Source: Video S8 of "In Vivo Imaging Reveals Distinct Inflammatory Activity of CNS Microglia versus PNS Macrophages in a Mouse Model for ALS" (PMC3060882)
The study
The authors use time-lapse two-photon microscopy in living, anaesthetised mice to watch microglia, macrophages and axons in the SOD1-G93A model of amyotrophic lateral sclerosis (ALS), at ages before and after symptoms appear, with and without small laser injuries.

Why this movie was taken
It is one of a set filmed in the superficial dorsal column of the exposed lumbar spinal cord, which carries mainly ascending fibres, for comparison with control mice, later disease stages and the lateral column. The mouse is a 60-day-old (preclinical) SOD1-G93A mutant. Microglia (and blood monocytes) express EGFP, shown green to yellow-green; projection neurons and their axons express EYFP, shown in red. One axon is cut with a focused laser pulse at 0 min; autofluorescence marks the injury site. Rostral is left. Each frame is a maximum intensity projection of a z-stack, about 1 min apart; the printed clock runs from -20 to 60 min. Scale bar 20 µm.

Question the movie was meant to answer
How, if at all, do microglia and the axon behave before and after the laser cut in this region at this stage?

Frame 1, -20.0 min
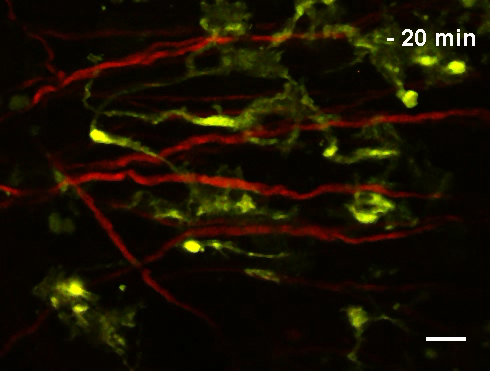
The superficial dorsal column of this preclinical mutant is quiet and uncut: EYFP-filled axons, mostly ascending sensory fibres, run continuously along the rostrocaudal axis. One crosses the others obliquely, and none shows the beading or fragmentation expected of a degenerating fibre. Among them sit EGFP-expressing microglia, the cord's resident immune cells. Several have a compact bright soma with long, thin processes, some running parallel to the fibres, a shape that probably reflects the narrow spaces between axon bundles.

Other EGFP cells are broad and sheet-like, ring-shaped or rounded with few visible processes. Since monocytes also carry EGFP, some may be perivascular or meningeal macrophages or blood-derived cells, so shape alone does not prove SOD1-driven activation. Apparent contacts with axons are also uncertain, because the projection flattens depth.

In healthy CNS tissue, microglia keep their somata largely still while extending and retracting processes to survey their surroundings. Damaged cells release ATP, which draws those processes in through P2Y12 receptors within minutes. The laser cut will test whether microglia at this stage still surveil and converge on a wound, and how the severed axon's two ends fare. This single frame sets the anatomy; motility must come from the next ones.

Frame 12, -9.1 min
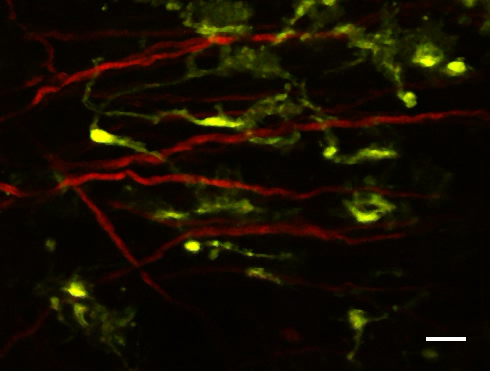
The microglia are surveying: before any injury, the bright somata keep their places among the fibres while their thin processes and sheet-like edges are remodelled. The microglial process running along a lower axon gains short side protrusions and becomes more irregular, a branch of the cell farthest caudal in the lower tissue shortens, and the broad arbor in the middle of the field thins and rearranges. The ring-shaped cell reshapes around its opening without migrating. Such changes probably reflect actin-driven extension and retraction, with no common target, so surveillance appears preserved at this preclinical stage.

The main EYFP-filled axons remain continuous and unbeaded. The oblique fibre and a lower fibre lose signal toward their ends, but a slight shift in depth explains this better than degeneration, and could also exaggerate some microglial changes. Faint rounded EGFP bodies come and go near the rostral side; they may be mobile monocytes, but cannot be tracked reliably.

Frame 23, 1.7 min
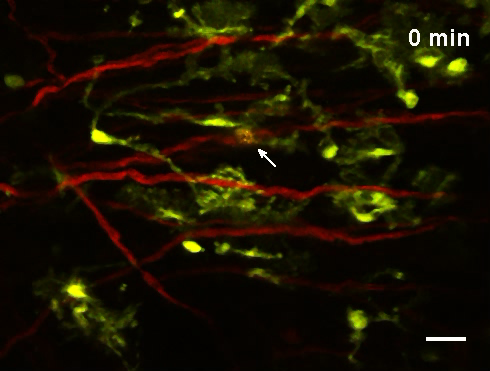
The laser has just cut one EYFP axon, and the microglia have not yet visibly converged on the wound. Until the cut, the arbors changed only modestly around stationary somata. Now a speckled autofluorescent spot marks the lesion, and the axon dims on both sides of it while staying bright farther caudally. Cytosolic EYFP may be leaking out or bleached, so the dim stretch need not be degeneration. The neighbouring axons remain continuous, so the damage looks confined. If this is an ascending sensory fibre, its caudal stump is still attached to the cell body.

The microglial sheet and flat process beside the lesion lose signal, perhaps from local damage. Microglia deeper in the field suddenly show looping branches, and the ring-shaped cell gains a wider fringe. ATP release could trigger outgrowth, but these branches do not clearly point at the wound. The oblique and lower fibres also regain length, which supports the earlier depth-shift reading and makes refocusing the likelier cause.

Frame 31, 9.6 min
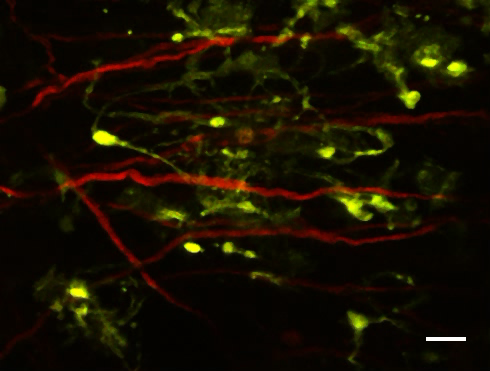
Microglia now answer the injury by sending processes to it while their somata stay put. The looping arbor between the cut axon and the next fibre pushes its leading edge steadily toward the lesion, roughly 1 µm/min, and its tips gather into a bright front just short of it. On the caudal side, the ring-shaped cell closes much of its opening and puts out fine branches that lean toward the wound. Meanwhile, the elongated cell beside the lesion rounds up and a process farther away shortens, so the reach is directed rather than general. ATP probably drives it, perhaps sensed through P2Y12 as in brain; ATP alone sets dorsal horn microglia in motion in cord slices [PMC2857828], and in the superficial dorsal column the response also needs nitric oxide signalling [PMC3428282]. The earlier looping branches may therefore have included real early outgrowth, not just refocusing.

The cut axon's rostral stump changes late: only in the last minutes does a bright, blunt end stand out about 20 µm from the lesion, with dim EYFP between. This suggests early dieback or end-bulb formation. The adjacent fibre under the arbor looks thicker, possibly from swelling or a depth shift, but remains continuous.

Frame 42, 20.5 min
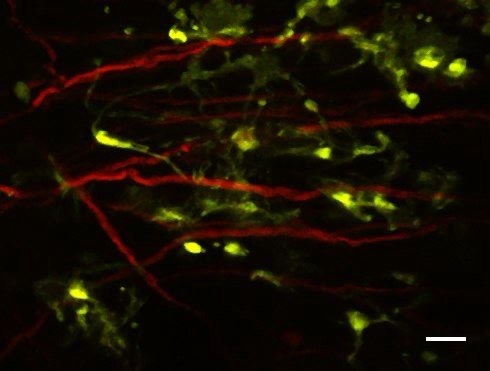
Microglial processes reach the wound and wrap it. Fine tips from the arbor below cross the last gap at about 13–16 min, and EGFP then builds around the autofluorescent core into a compact, bright shell. The mesh behind thins, as expected if membrane and cytoplasm are redistributed into the tips. Help also comes from other sides: a caudal cell stretches a process toward the lesion, and thin bulb-tipped branches descend from the sheet-like arbor opposite. The somata mostly hold position, so this is process recruitment, probably along an ATP gradient, to shield or clear debris. The rounded cell beside the lesion fades, so it may be damaged or out of focus.

The cut axon's rostral end forms a bright bulb, then withdraws slightly, while the dim caudal EYFP clears, leaving both stumps nearly 30 µm from the core. Calcium-driven cytoskeletal breakdown probably underlies this early dieback. The caudal stump also begins to look interrupted about 55 µm from the core: at a spot that was already dimmer than its flanks before the cut, EYFP falls to background by about 13 min and stays there. A preformed narrowing, perhaps a node of Ranvier, may be parting, although this stump is dim now and a thin bridge could be missed. Neighbouring axons stay continuous.

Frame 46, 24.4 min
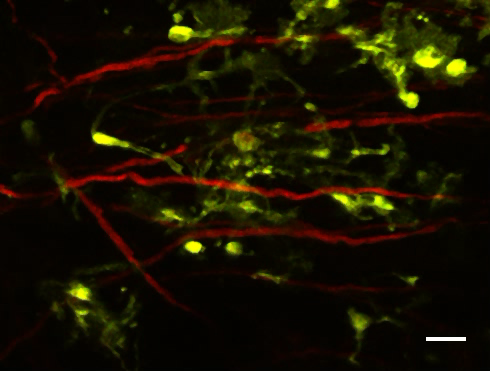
The microglia keep investing in the wound, and their response broadens from a tight shell into a wider mesh of processes. Fine EGFP branches now fill the tissue between the lesion and the neighbouring axon and extend caudally, and their tips swell into bright beads short of the core. The mesh appears abruptly at about 21.5 min, as distant cells and axons also sharpen, so a depth shift probably revealed part of it, and may also explain the dimmer shell. The beading develops more gradually and is better evidence of real remodelling, perhaps as tips stall or take up debris. The neighbouring somata still do not migrate.

The first rapid dieback has slowed: the rostral end creeps from about 27 to 30 µm from the core, and the caudal tip holds near 30 µm. In the sharper view the interruption in the caudal stump is unmistakable, a gap of about 5 µm with no EYFP above background between two bright stretches. It lies where the axon was dimmest before the cut, so the stump is probably fragmenting at a preformed weak point; a node of Ranvier would fit, but no nodal marker is shown. Adjacent fibres remain continuous.

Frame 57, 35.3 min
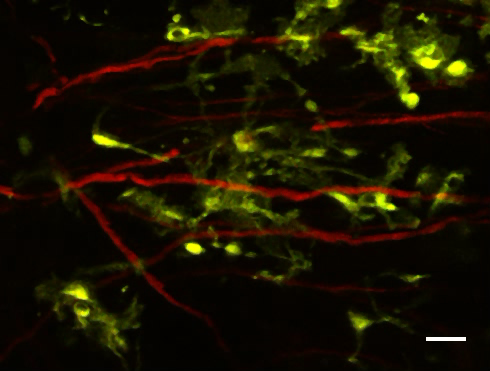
The microglia stop expanding rapidly and consolidate their hold on the wound. EGFP rebuilds around the autofluorescent core, with a thick loop on its caudal side, while the coarse beads below break up into finer strands that converge on the lesion. Caudally, a dumbbell-shaped process draws in its far end by about 15 µm, mostly by 31 min, while its near end stays put. This leaves a bead, probably as its contents shift toward the wound. Somata still do not migrate.

About 60 µm from the lesion, a rounded EGFP swelling at the edge of a sheet-like cell opens a dark cavity from about 28 min that is still there at 35 min. It may be a vacuole or an engulfed body, and need not be a response to the cut.

Both axon stumps slip back slightly, to roughly 34 µm from the core, so dieback is slow rather than paused. The gap in the caudal stump stays open and widens from about 5 to 10 µm as the axon on its far side thins. The terminal piece beyond the gap keeps its caudal end in place and shortens only at the tip facing the lesion, as expected of a cut-off fragment eroding rather than a whole stump sliding back. Neighbouring axons remain continuous.

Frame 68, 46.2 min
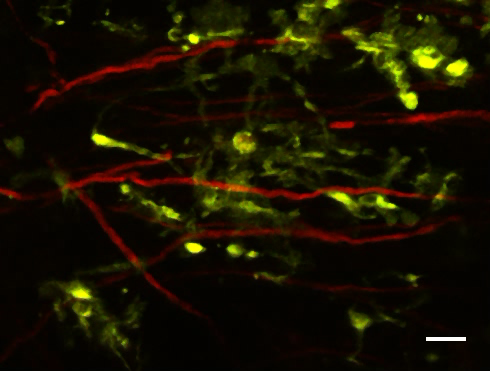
The cut axon's caudal stump, the end probably still attached to its cell body, is breaking up faster. The gap about 55 µm from the core is about 13 µm wide by 39 min and 27 µm by 46 min, because the continuous part thins and pulls back caudally. A shift in depth near 41 min dims other fibres too and exaggerates the jump, but the gap was widening before it and goes on afterwards. By about 44 min a small EYFP bead stands alone in the gap, perhaps on a thread too thin to see. The stranded terminal piece is bright and blunt; its caudal end stays put while its lesion-facing tip slips to about 42 µm from the core, so it shortens from about 18 to 11 µm. The rostral stump slips only to about 38 µm. Calcium-activated calpain cutting the cytoskeleton is the likely cause; in rat spinal cord, calpain inhibitors protected cut axons from fragmentation for up to an hour [PMC5109185].

The microglia keep the core enclosed, but their caudal loop fades by 46 min, leaving a rounder shell. A thin branch from the sheet-like arbor lies at the retreating caudal tip, and a long process of the elongated cell on the rostral side lies over the rostral bulb; neither shows engulfment. Neighbouring axons remain continuous.

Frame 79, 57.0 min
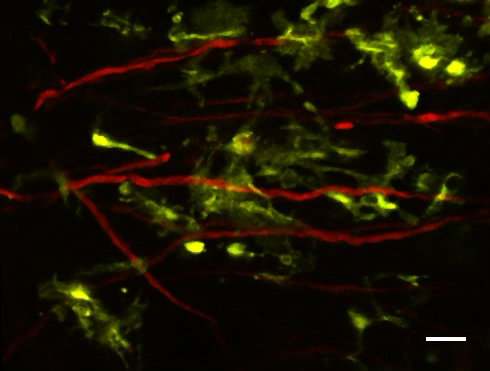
The cut axon's caudal stump keeps falling apart, while the microglia hold and remodel their wrap without advancing on it. The continuous part of this stump retreats about 5 µm more, widening the gap from roughly 27 to 33 µm, and its end swells into a bright bulb. The small EYFP bead in the gap travels caudally after it at just under 1 µm/min, as though drawn along a thin remnant of the axon. The stranded piece shrinks from about 11 to 9 µm and brightens. Lasting separation makes true fragmentation much more likely than faint bridging of the whole gap, probably through continued calpain-driven cytoskeletal breakdown. No microglial process visibly engulfs the piece, so it may be rounding up or leaking EYFP. The rostral stump stays near 39 µm from the core, with a blunter, brighter tip.

The microglial shell around the core becomes dimmer and less regular, while strands fan out over the neighbouring axon and a caudal process broadens into a paddle by about 50 min. The process that had lain over the rostral bulb, and appeared to reach past it, draws back from about 50 min and ends short of the bulb by 57 min. Slight refocusing near 55 min may exaggerate the fan. Somata remain in place and uncut axons stay continuous, so over this hour the damage stays confined to the severed fibre.

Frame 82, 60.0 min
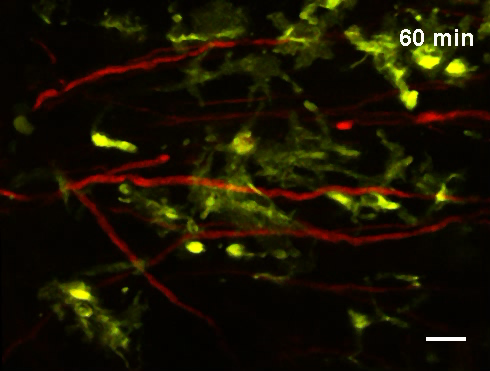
The wound response has settled: microglia still enclose the core and fan over the neighbouring axon, but keep remodelling individual processes. Beside the rostral stump, an elongated EGFP cell withdraws the process ending near the axon tip by about 10 µm at a steady 3 µm/min. It becomes a short, thick rod, probably by actomyosin contraction drawing cytoplasm back. Caudally, the paddle narrows and in the last minute sends a thin tip about 6 µm toward the gap in the cut axon. The tip does not reach the stranded EYFP piece, so engulfment remains unproven; debris signals could be guiding it.

Both stumps and the stranded piece hold nearly steady, so dieback has paused, at least briefly. Uncut axons stay continuous.

Over the hour, microglia in this preclinical mutant surveyed and reached the wound within about 15 minutes with little soma movement, while axonal damage stayed local. Whether that response is fully normal requires the control movies.

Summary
Microglia survey the cord with motile processes and redirect them to damage, while cutting an axon starts local breakdown of its ends. From -20 to 0 min, microglia remodelled their branches around mostly stationary somata, and the bright axons stayed unbeaded. After the cut at 0 min, processes turned toward the lesion by about 10 min, crossed the last gap at 13–16 min, and had enclosed the autofluorescent core by 20 min. From 24 min they spread and reshaped a mesh that lasted to 60 min. ATP probably drives this, with P2Y12 as its likely sensor, as in brain; in the superficial dorsal column the response also needs nitric oxide signalling [PMC3428282]. None of these was measured here.

Both stumps lay about 30 µm from the core by 20–24 min. The rostral stump then slipped slowly to about 40 µm and kept a blunt, bright tip. The caudal stump lost its EYFP about 55 µm from the core, at a spot already dim before the cut, by about 13 min; the gap was clear at 21.5 min and never closed. By 60 min the bright continuous part began roughly 80 µm away, leaving a shrinking stranded piece. Calcium-activated calpain is a likely cause. Neighbouring axons stayed continuous.

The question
The movie answers it for this one lesion. Microglia in this region and at this stage survey before injury (compare -20 and 1.7 min) and send processes to a wound. The wrap is present at 24.4 min and still there at 60 min, with little soma migration. The axon was intact until cut, then died back on both sides and fragmented caudally (24.4, 46.2 and 60 min). No engulfment of axon debris was resolved. By eye, the control dorsal-column movie (Video S7) shows the same kind of response, processes wrapping the wound while somata hold still, and so does the clinical-stage one (Video S9). In the lateral column of another 60-day mutant (Video S3), somata move to the wound and a dense cell mass forms. The dorsal response here therefore looks preserved rather than enhanced, but one movie per condition and depth shifts prevent a test of speed or strength.

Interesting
1. The caudal stump breaks where the axon was dimmest before the cut, with EYFP there about two thirds of that on either side, while the rostral stump stays whole (24.4–60 min). A node of Ranvier or other narrowing may be a weak point. I am confident of the place, but not of its identity. The rostral–caudal difference is probably not general: in the control dorsal-column movie the rostral side also leaves an isolated piece, and laser-cut dorsal column axons are known to degenerate in both directions [PMC6588497]. Repeated cuts with axonal calcium imaging, nodal labelling and calpain inhibition would test it.

2. An elongated EGFP cell beside the lesion, present at 1.7 min, rounds up, shrinks steadily and is gone by 24.4 min. The laser may have injured it, so the wrap could be answering a dying microglial cell as well as an axon. Confidence is moderate to low, because it may have left the imaged depth. A death dye, deeper stacks and off-axon lesions would help.

3. An elongated EGFP cell on the rostral side keeps a process over the rostral bulb for much of the second half hour, then withdraws it and is a short rod by 60 min, while others still hold the wound. It may have sampled the stump and let go, or be a different cell type or state; overlap in projection does not prove contact. The shape change is fairly certain; its cause is not. P2Y12 and monocyte markers, with uninjured time-matched imaging, could separate these possibilities.

